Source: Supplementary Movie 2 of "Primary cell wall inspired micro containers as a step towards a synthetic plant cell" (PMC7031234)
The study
The authors build cell-free capsules called plantosomes: an outer shell of cellulose nanofibres and pectin, a thin lipid layer beneath it (oleic acid/oleate with the phospholipids POPC and POPE), and a water core. They test how the capsules respond to changes in the surrounding solution. Preparations also contain microcapsules filled with lipid instead of water.

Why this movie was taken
It follows a plantosome in ammonium acetate at different pHs, by confocal microscopy in a flow chamber. Red is Rh-DOPE, a rhodamine-labelled phospholipid mixed into the lipid; the shell and the water are not labelled. In this experiment the capsules start in 100 mM NaCl, receive about 0.2 M ammonium acetate at pH 6.5, and are then flushed with solutions that raise the pH in steps to about 8.0, 8.3 and 8.6, each pumped for 45–60 min. Labels printed in the frames give the stage. Frame interval and scale are not stated; plantosomes at the start average 20 ± 5 µm across. It is unsure whether all frames show the same field.

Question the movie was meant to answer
Do the size, shape or lipid distribution of the capsule change as the solution is changed, and if so, at which step?

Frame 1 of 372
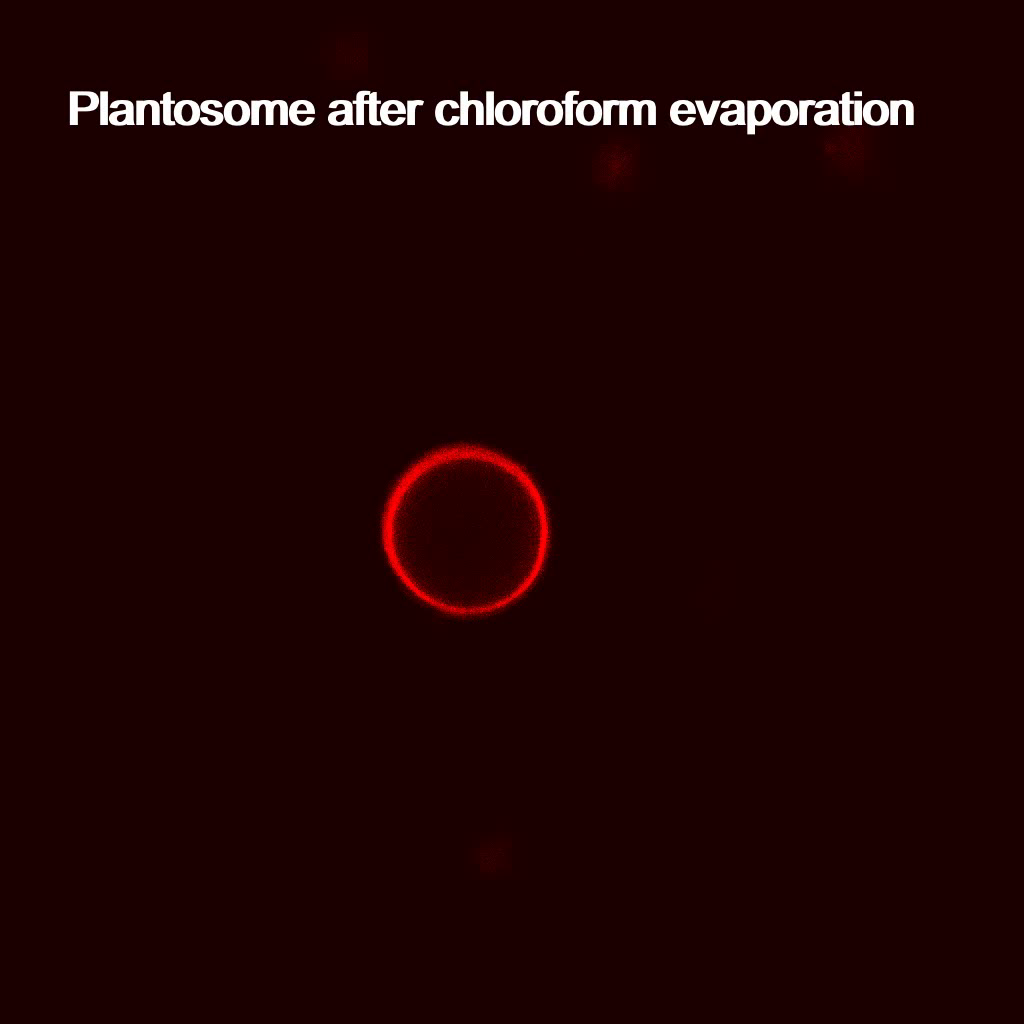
The plantosome is a cell-free mimic of a young plant cell: a porous but stiff shell of cellulose nanofibres and pectin stands in for the primary wall, a lipid layer beneath it for the plasma membrane, and water for the interior. The lipid should control what crosses, while the wall bears load and limits swelling. Its pH-sensitive part is the oleic acid. In other fatty-acid systems, the protonated form favours oil-like phases, roughly half-ionised mixtures near pH 8–9 favour bilayers, and more fully ionised oleate tends toward micelles. Raising the pH should therefore change how the lipid packs, while ammonium acetate, through permeable ammonia and acetic acid, may also shift internal pH and osmotic balance.

At this stage, after chloroform removal, the capsule is intact and round. Rh-DOPE is confined to a closed, continuous rim around a nearly unlabelled core, so this is a water-filled capsule, not a lipid-filled one. The rim is thicker along one side, so lipid is probably unevenly spread, though slight tilt or focus could contribute. Its width cannot tell a single bilayer from a thicker lipid film, and the unlabelled wall must be inferred. The faint patches elsewhere are probably out-of-focus lipid-bearing particles.

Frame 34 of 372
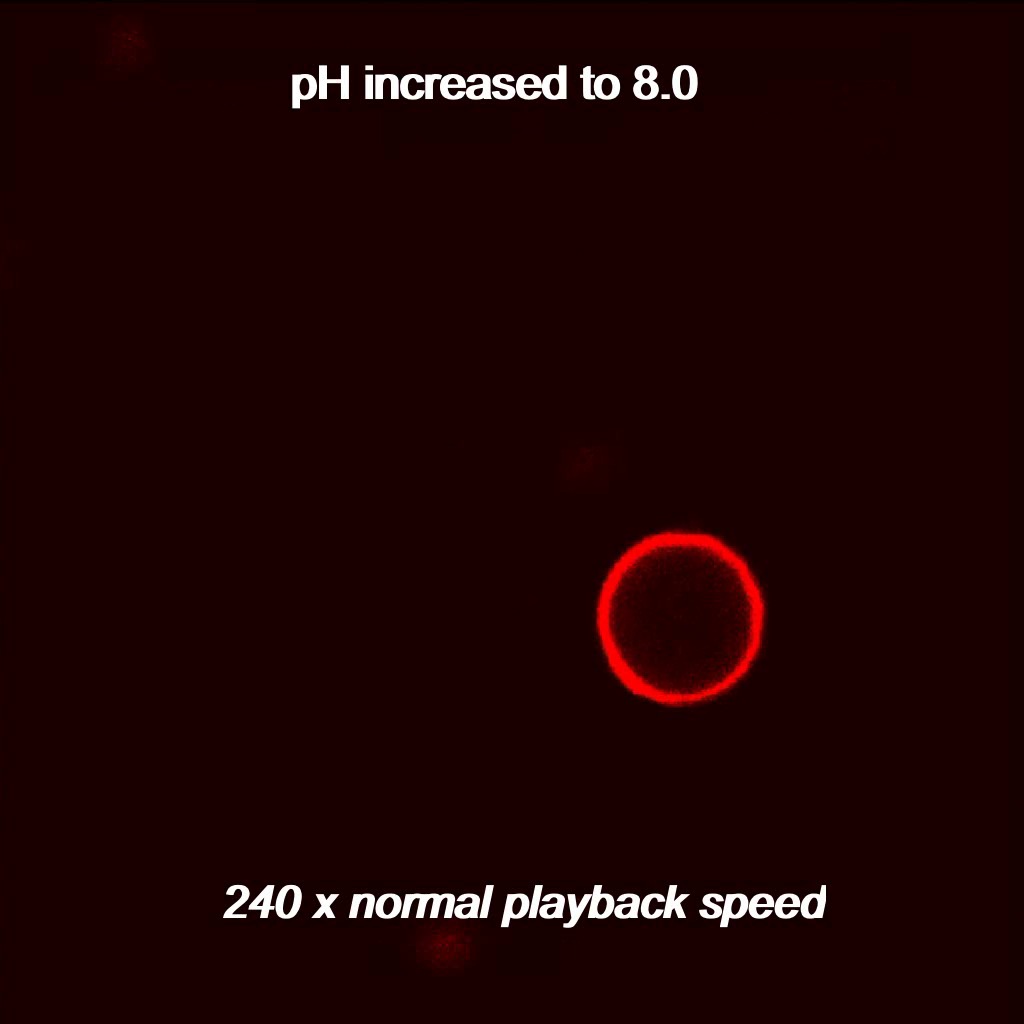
The capsule keeps its volume through the ammonium acetate step. After an hour at about pH 6.5 it is still round and roughly its starting diameter, with a closed Rh-DOPE rim and a nearly unlabelled core. About 0.2 M extra solute outside should draw water out if the lipid excluded it. The lack of lasting shrinkage fits ammonia and acetic acid crossing and carrying solute inward, or a shell stiff enough to resist collapse; a brief shrinkage could have been missed.

The rim is now brighter, broader and slightly faceted. Lipid may have redistributed beneath the shell, but gain, saturation or focus could produce the same look. The capsule has also moved relative to the surrounding lipid particles, so it may have shifted or be a different one.

The pH 8.0 label brings no further visible change. More oleic acid should ionise as this solution arrives, but these are probably the first moments of exchange, too early to call the lipid unresponsive.

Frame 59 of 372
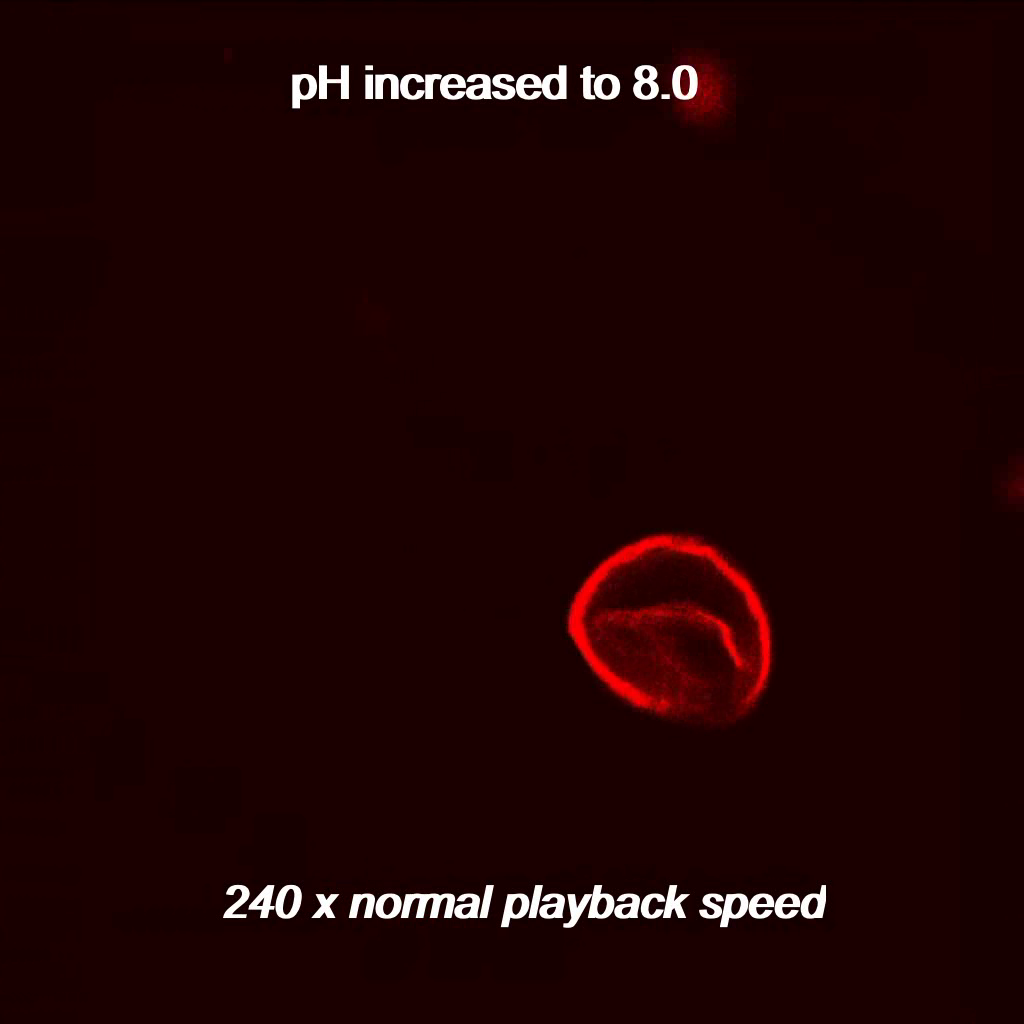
The plantosome buckles during the pH 8.0 step, after a delay. It stays round at first, then haze appears along one side of the core. An Rh-DOPE-bearing fold soon crosses the interior and lengthens while the outline broadens and becomes angular, like a ball losing its filling. Because the capsule stays in place throughout, this looks like a real change in one object.

The simplest reading is that the core is losing water and the shell, bending more easily than it compresses, dents inward with its lipid. A lag followed by rapid folding fits a buckling threshold. The haze is probably lipid sheet lying nearly parallel to the focal plane. The wider section argues against even shrinkage, but volume cannot be measured from one slice.

Ionising oleic acid may make the layer more bilayer-like and better at holding back solutes, so that outside solute draws water out. Alternatively, lipid may be peeling from the unlabelled shell, as in plasmolysis, or flow may be deforming a softened capsule.

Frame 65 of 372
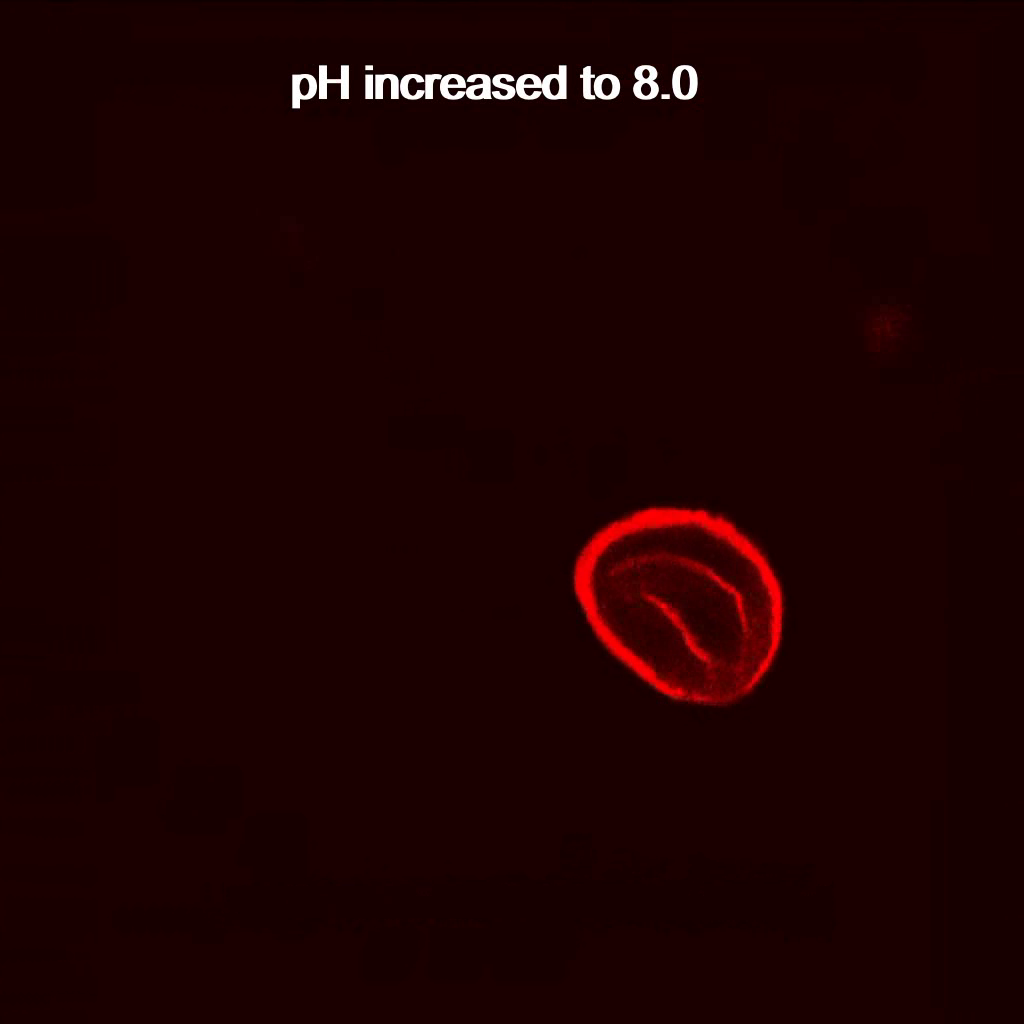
The dent rearranges into a deeper, better-defined pocket, still without collapsing the plantosome. Part of the haze in the core sharpens into a second Rh-DOPE line facing the first. The outer rim, at first faint and hazy at one corner near the fold, becomes complete again around a smoother oval. A cup-shaped dent entering from above or below the focal plane would be cut this way: an outer wall with the dent's two sides inside it. The lipid probably now stands steeper to the plane, so the haze gives way to lines.

The section widens a little more and then starts to narrow again within the last few frames, so the shape has not come to rest. Any water loss would be taken up by folding, since the section is still larger than before buckling. However, the capsule shifts by about a sixth of its original diameter while the second line appears, and nearby particles drift and dim, so rolling or a focus change could also reveal that line and bring the rim into view. Without a shell label, lipid sheets peeling inward remain possible, although the persistent bright rim shows that much of the lipid has stayed at the periphery.

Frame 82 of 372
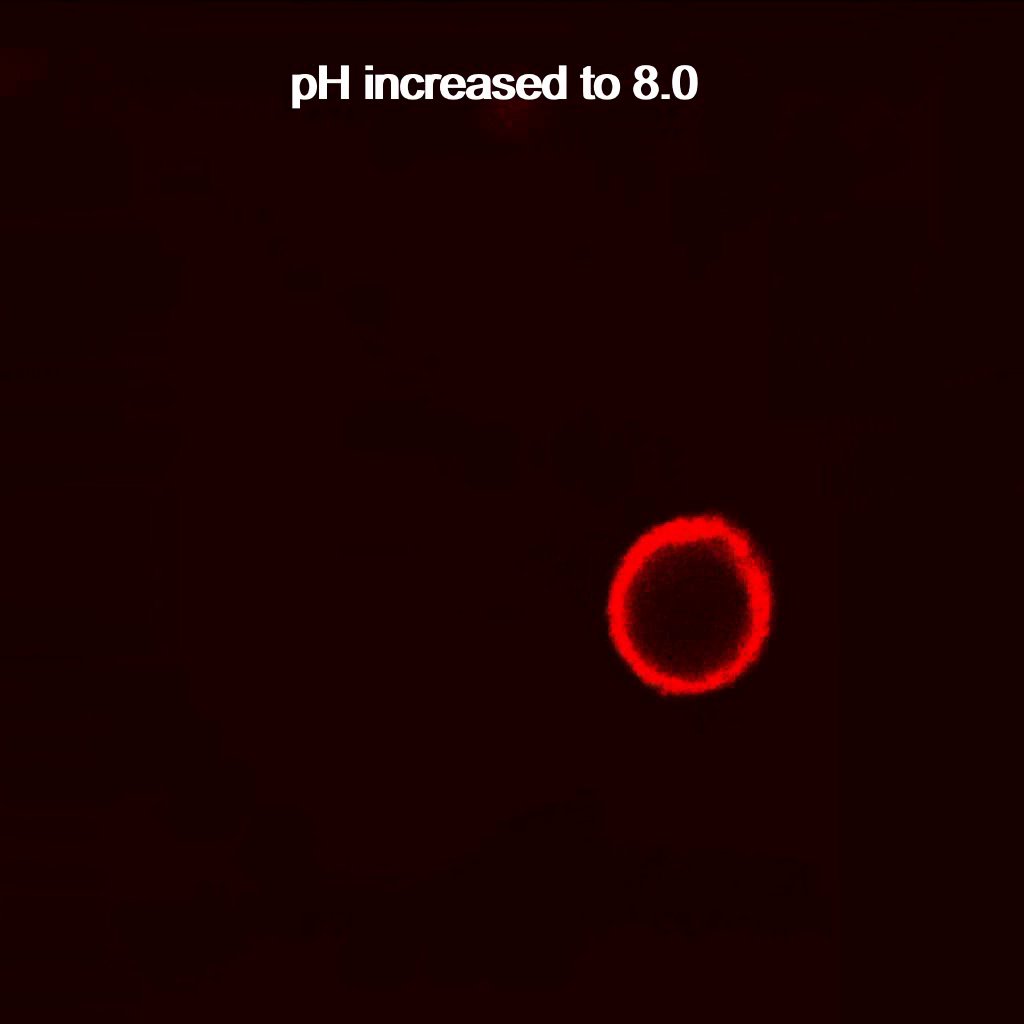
The plantosome loses its visible dent and becomes round again while still in the pH 8.0 solution. The two inner Rh-DOPE lines shorten and fade into haze, then vanish. The flattened side keeps a small lipid-bearing kink until late, then rounds quickly, leaving a closed rim around a nearly unlabelled core. The section narrows throughout and ends at about the diameter it had before buckling.

The simplest reading is that water re-enters and pushes the dent out, helped by elastic recoil of the shell. Probably ammonia and acetic acid slowly cross the lipid and carry solute inward, easing the osmotic pull, much as a plasmolysed cell recovers when the solute can permeate. The narrowing fits a flattened capsule rounding up and need not mean volume loss. However, the Rh-DOPE rim is now clearly wider and fuzzier than before the dent formed. Lipid may have gathered there, or the focal plane may now cut a smaller cap, where the wall is oblique and the dent is out of view. If the recovery is real, neither shell nor lipid was visibly ruptured.

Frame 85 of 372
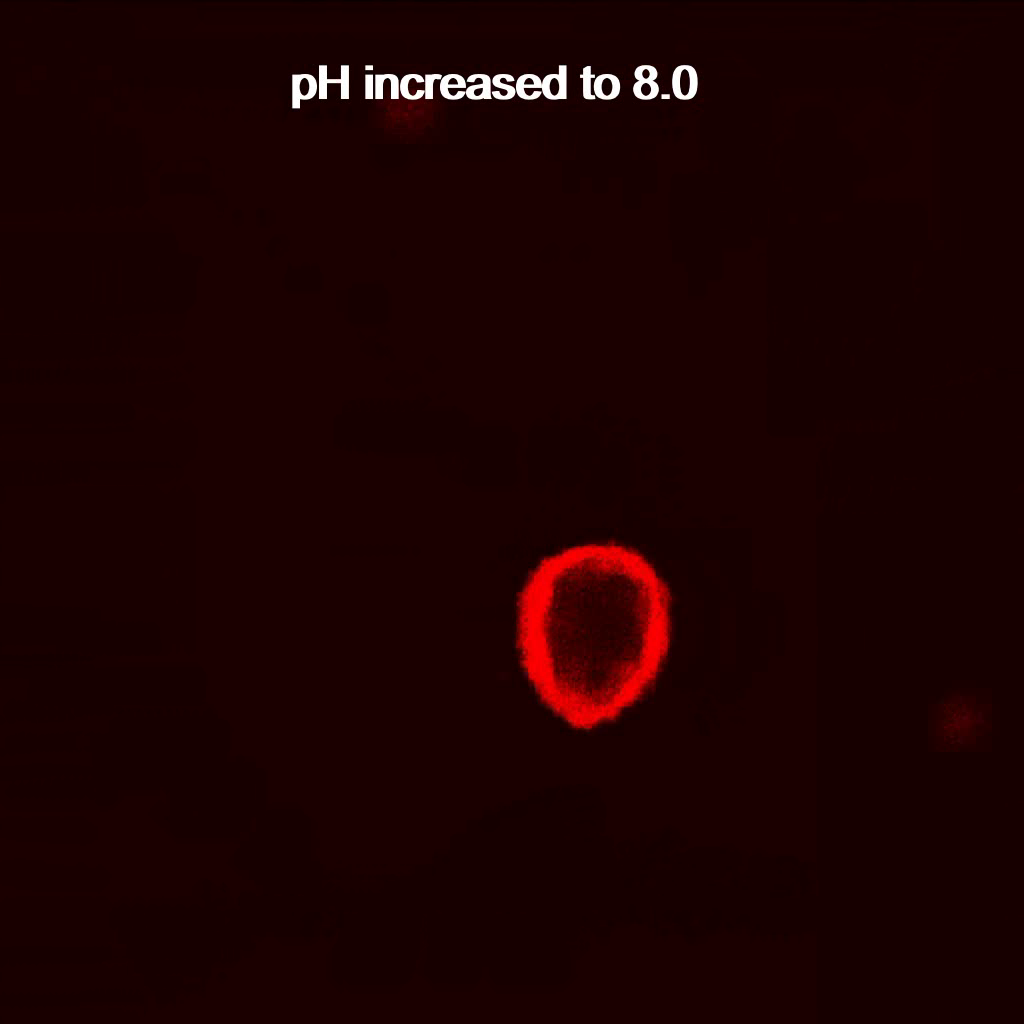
The plantosome does not stay round: still at pH 8.0, it narrows and draws out into an egg-shaped section with a tapered end. The whole field slides first, with capsule and particles moving together, and then nearly stops. The taper becomes sharpest after that, so displacement alone does not explain it.

The Rh-DOPE rim stays closed but thickens, most along one flank, while haze spreads inward near both ends. The clear core loses about a quarter of its sectional area, much more in proportion than the outline does. Lipid-bearing wall probably lies more obliquely to the focal plane, as it would where the shell is flattening or starting to fold again, or the lipid layer itself is becoming thicker. Renewed water loss in a softened shell could do this. Alternatively, the capsule may have been nudged or rolled, or the focus shifted, exposing a less round part of the same deformed body; particles brighten as the slide begins, so the view probably did change, but a sphere would stay circular at any focus.

The recovery inferred earlier may therefore have been incomplete, or only a change of view. Nothing suggests rupture.

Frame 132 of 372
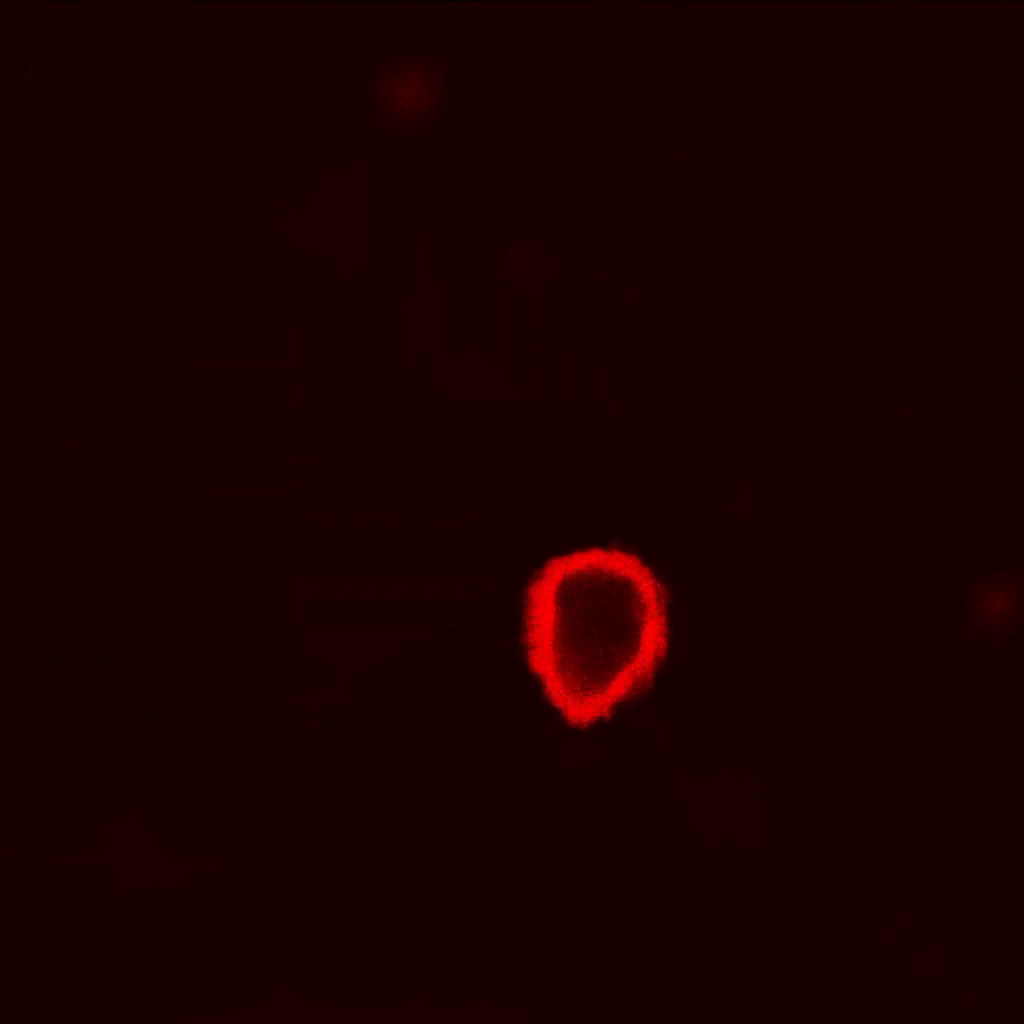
The plantosome now holds its shape: the egg-shaped section persists, so the taper was not just a passing disturbance. Most of the remaining change comes early, when the section narrows slightly, one flank straightens toward the pointed end, and haze in the core retreats to leave a clearer inner edge. After that it barely changes, although no new pH label has appeared.

A lasting point suggests that a solid, bending-resistant shell sets the outline, since a fluid lipid layer alone would tend to smooth a sharp corner; the shell itself remains unseen. The Rh-DOPE rim stays closed and follows that outline, still thicker on one flank, with no sign of lipid pooling in the core.

Slight further water loss could explain the early narrowing, but so could a small tilt or focus change. The following stability argues against continuing collapse. One neighbouring particle drifts while the capsule stays put, so the capsule is probably resting on or caught against a surface.

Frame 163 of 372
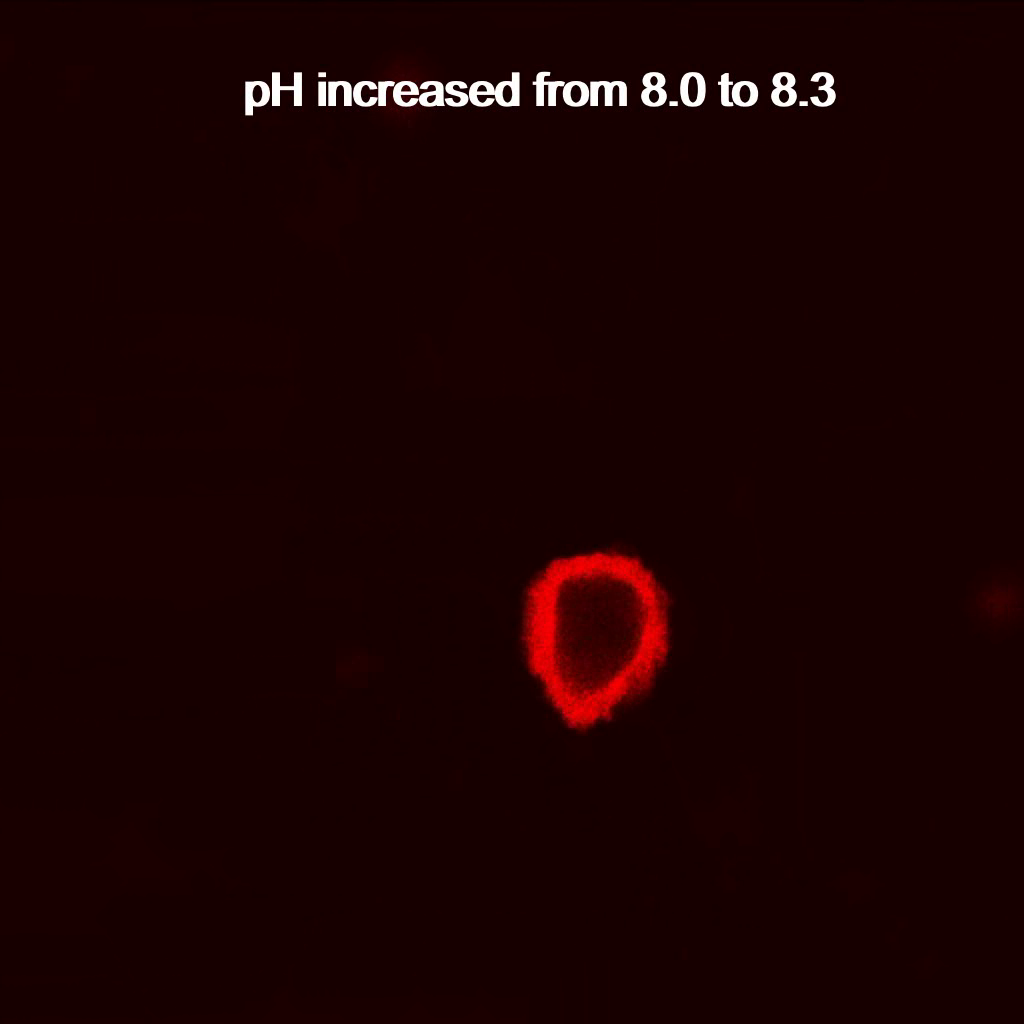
The plantosome does not visibly respond as the pH 8.3 step begins. Before and after the new label appears, the section keeps its size, straight flank and pointed end, and the Rh-DOPE rim stays closed around a nearly unlabelled core. The rim looks slightly broader and softer, mainly along the flanks, but this is too small to separate lipid thickening from slight tilt or defocus.

More oleic acid should be ionising as the solution exchanges, and the share of ammonium present as permeable ammonia should roughly double between pH 8.0 and 8.3. Neither has yet restored the round shape or folded the shell again, so the taper may be a set deformation of the shell, or the forces across it may be nearly balanced. The response at pH 8.0 also came after a lag, so it is too early to call this step ineffective. Faint particles come and go while the capsule stays put, which fits the idea that it is held against a surface.

